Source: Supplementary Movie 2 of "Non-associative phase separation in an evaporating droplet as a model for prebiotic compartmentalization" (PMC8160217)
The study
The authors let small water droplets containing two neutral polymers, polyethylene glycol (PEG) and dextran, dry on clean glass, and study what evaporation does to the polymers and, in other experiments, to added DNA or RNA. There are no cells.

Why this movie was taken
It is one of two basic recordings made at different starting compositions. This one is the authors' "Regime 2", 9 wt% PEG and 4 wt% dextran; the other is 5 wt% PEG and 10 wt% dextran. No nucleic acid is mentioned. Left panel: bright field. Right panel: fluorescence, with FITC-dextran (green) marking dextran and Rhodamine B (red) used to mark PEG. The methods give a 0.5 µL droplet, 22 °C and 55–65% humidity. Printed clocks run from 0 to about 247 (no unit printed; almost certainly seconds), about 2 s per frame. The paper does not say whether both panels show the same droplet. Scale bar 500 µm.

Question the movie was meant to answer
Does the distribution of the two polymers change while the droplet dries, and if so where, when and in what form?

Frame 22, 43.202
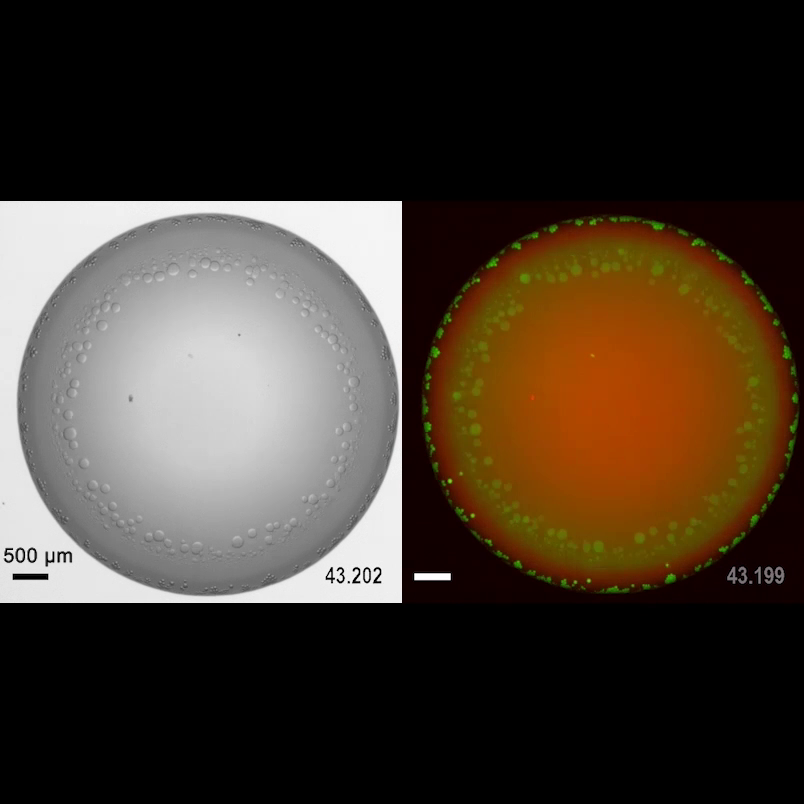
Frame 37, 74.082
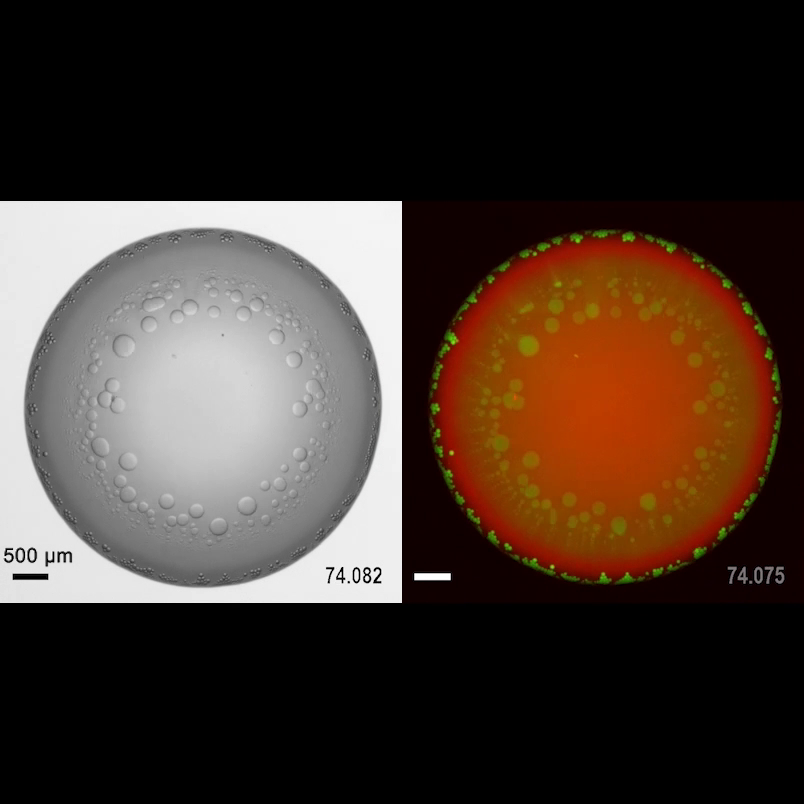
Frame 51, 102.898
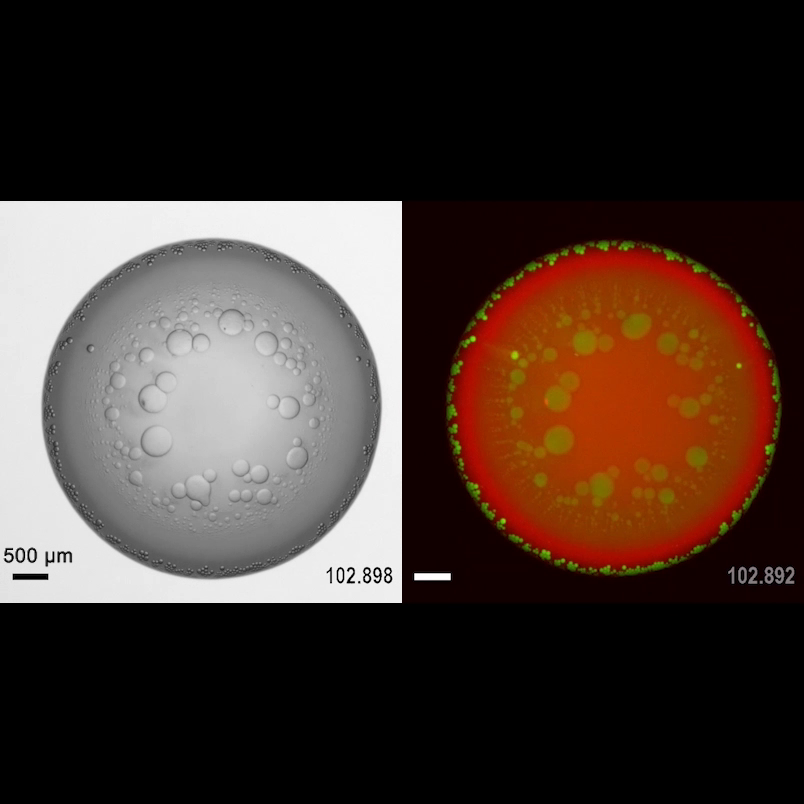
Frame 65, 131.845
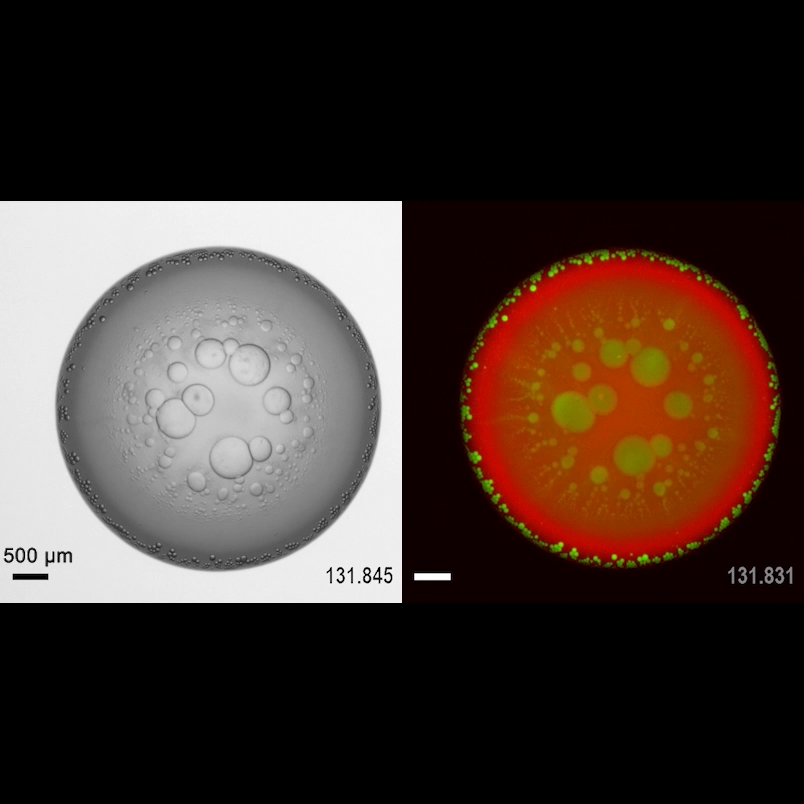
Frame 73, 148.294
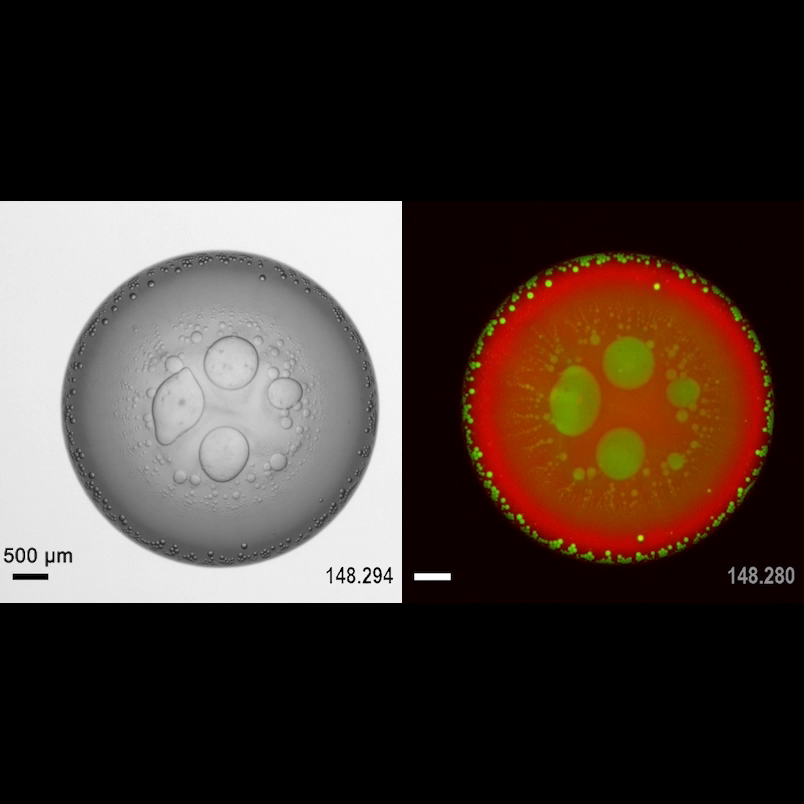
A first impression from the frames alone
Rim beads are released one by one, pausing and then shooting inward, as if a threshold must be crossed. Seen: most rim beads stay with the retreating edge, yet single beads creep or linger just inside it and then cross the belt at about 100-200 µm/s while neighbours remain. Smooth entrainment would be expected to carry off many beads together. Inference: a bead may be held in the wedge at the edge until growth, edge retreat or thinning makes it too large for the local film, or lifts it into the fast layer. Capillary squeezing out of a wedge is an alternative to purely surface-tension-driven flow. This would be an intermittent, size-gated delivery route from rim to core.

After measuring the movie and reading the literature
Rim beads creep, then dash inward one by one
In a drying polymer droplet, dextran-rich beads parked at the retreating edge mostly leave singly and then dash inward at roughly 170 µm per second, about half of them after a visible slow creep; when they go is linked to distance from the edge and stage of drying, with no size difference found, while the driving force is untested.

What cannot be tested comes first: no flow, height or force was recorded, so the cause of the dash is inference, and a two-second interval cannot tell a true threshold from a steep smooth gradient. The size test that could be run came out against the first reader's size gate.

What is seen is sound. Dextran-rich beads line the shrinking edge of the droplet, and 21 of them were tracked leaving between frames 21 and 73, with largest steps of 65-229 µm/s (median 167). The same beads depart in bright field and fluorescence. A preceding wait is shown for 11 of 21, lasting six frames or more in 6; the others, mostly early, leave too quickly to say. Neighbours mostly remain, although counts fell by 5-6 beads around two releases. Movie 3 repeats the pattern in 66-72 events and Movie 1 by eye; three other movies are unclear.

What goes with release is distance. Beads about to jump sit farther from the edge than those that stay (176 against 156 µm), though that test reuses beads and chooses the last held frame. The strongest result is that the position from which beads jump moves inward as drying proceeds: rho=0.89 in 20 releases here and 0.48 in 67 in Movie 3. Distance is not sufficient: before frame 77 only 12 of 50 tracks beyond 150 µm were released, and 12 of 20 beyond 190.

Size does not separate them: 81 against 81 µm here (p=0.69) and 42 against 42 in Movie 3 (p=0.79). Frame-level comparisons go both ways, and beads are only five or six pixels wide, so a joint rule of size and depth remains open.

Before the jump the longest waiters speed up over one or more frames (for example 13, 42, then 275 µm per frame), and one Movie 3 bead accelerates smoothly while another reaches 257 µm and stalls. A bead sliding along a steep velocity gradient fits better than a latch. Steps grow inward, which argues against squeezing from the wedge as the main drive.

The source paper explains early inward transport by Marangoni flow and late rim pinning by thinning, and a reviewer noticed beads that pin and ripen before moving. Its Figs 1-4 and Supplementary Fig. 1 show stills, not escapes. Related work on dextran-PEG and sugar drops shows rim material drawn inward in other ways. The remaining novelty is modest: one-by-one escape from a zone that appears to widen.

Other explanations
(1) Size gate (first reader): about 15%. Test came out against it: one value per bead, released vs kept at >=150 µm, 81 vs 81 µm, p=0.69 (12 of 50); Movie 3 42 vs 42, p=0.79 (72 of 124; its kept group includes some beads first seen inward of the rim). Frame-level results disagree among themselves: all pre-77 p=0.91, isolated p=0.18; jumpers smaller at 150-180 and 180-220 µm in all frames (p=0.018, 0.001, mixes early and late) and at 95-150 µm in Movie 3, but larger at 180-250 there (48 vs 42, p=0.017). For the size gate: released beads often look large next to neighbours in bright field; at >=120 µm they trend larger (81 vs 69, p=0.12); diameters are only 5-6 px. A joint size-depth rule survives. (2) Capillary squeezing from the wedge: about 15%; steps increase inward (about 20 to 300-470 µm/frame), opposite to a force confined to the wedge, but it could give the creep. (3) Sticking to glass then detaching: about 10%; residue drifting to the edge at about the retreat rate is seen after some releases (by eye), but held beads follow the moving edge. (4) Artefact: under 2%. Remaining 3%: other, e.g. bead mergers pushing one out.

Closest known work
Nearest: PMC8160217 itself (opened, parts): same droplets; inward convection, rim pinning, loss of Marangoni flow on thinning. Left as new: bead-by-bead escape, its speed, and an escape distance that grows with time. PMC8954583 (opened, passages): dilute dextran-PEG; dextran domains at the contact line pulled inward as strings by receding PEG; wettability-driven, no separate bead dash. PMC6289994 (opened, passages): sugar drops; edge particles start moving inward at a definite time, some left behind; front about 0.5 µm/s from solidification/depinning. Abstracts only: PMC5428518, PMC9536018, PMC6351649 (ouzo oil ring at contact line). Five searches were run or fewer (44 = four), all limited to open papers.

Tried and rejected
Size percentile among all rim beads (mean 0.45): clusters inflate diameters, so redone with isolated beads (39) and one value per bead (41). Movie 3 as a finer time series: only 117 distinct images, about one per 4 file frames, so the first linking was discarded. My earlier statement that no bead stalled after starting to run is withdrawn: one Movie 3 track did. My earlier statement that Movie 3 jumps fall to none after frame 240 holds only for the 110-200 µm bin; 2 tracks starting after frame 235 were released. My earlier claim that late beads are held at the same positions as releasing ones is weakened: only 3 tracks starting after frame 77 reached 170 µm, though three tracks first seen after frame 70 stayed 32-41 frames at 158-198 µm. Movie 3's fraction released by level is uninformative because its kept group includes beads first seen inward of the rim. Release size against time: no trend (rho=0.21, p=0.44, n=15).

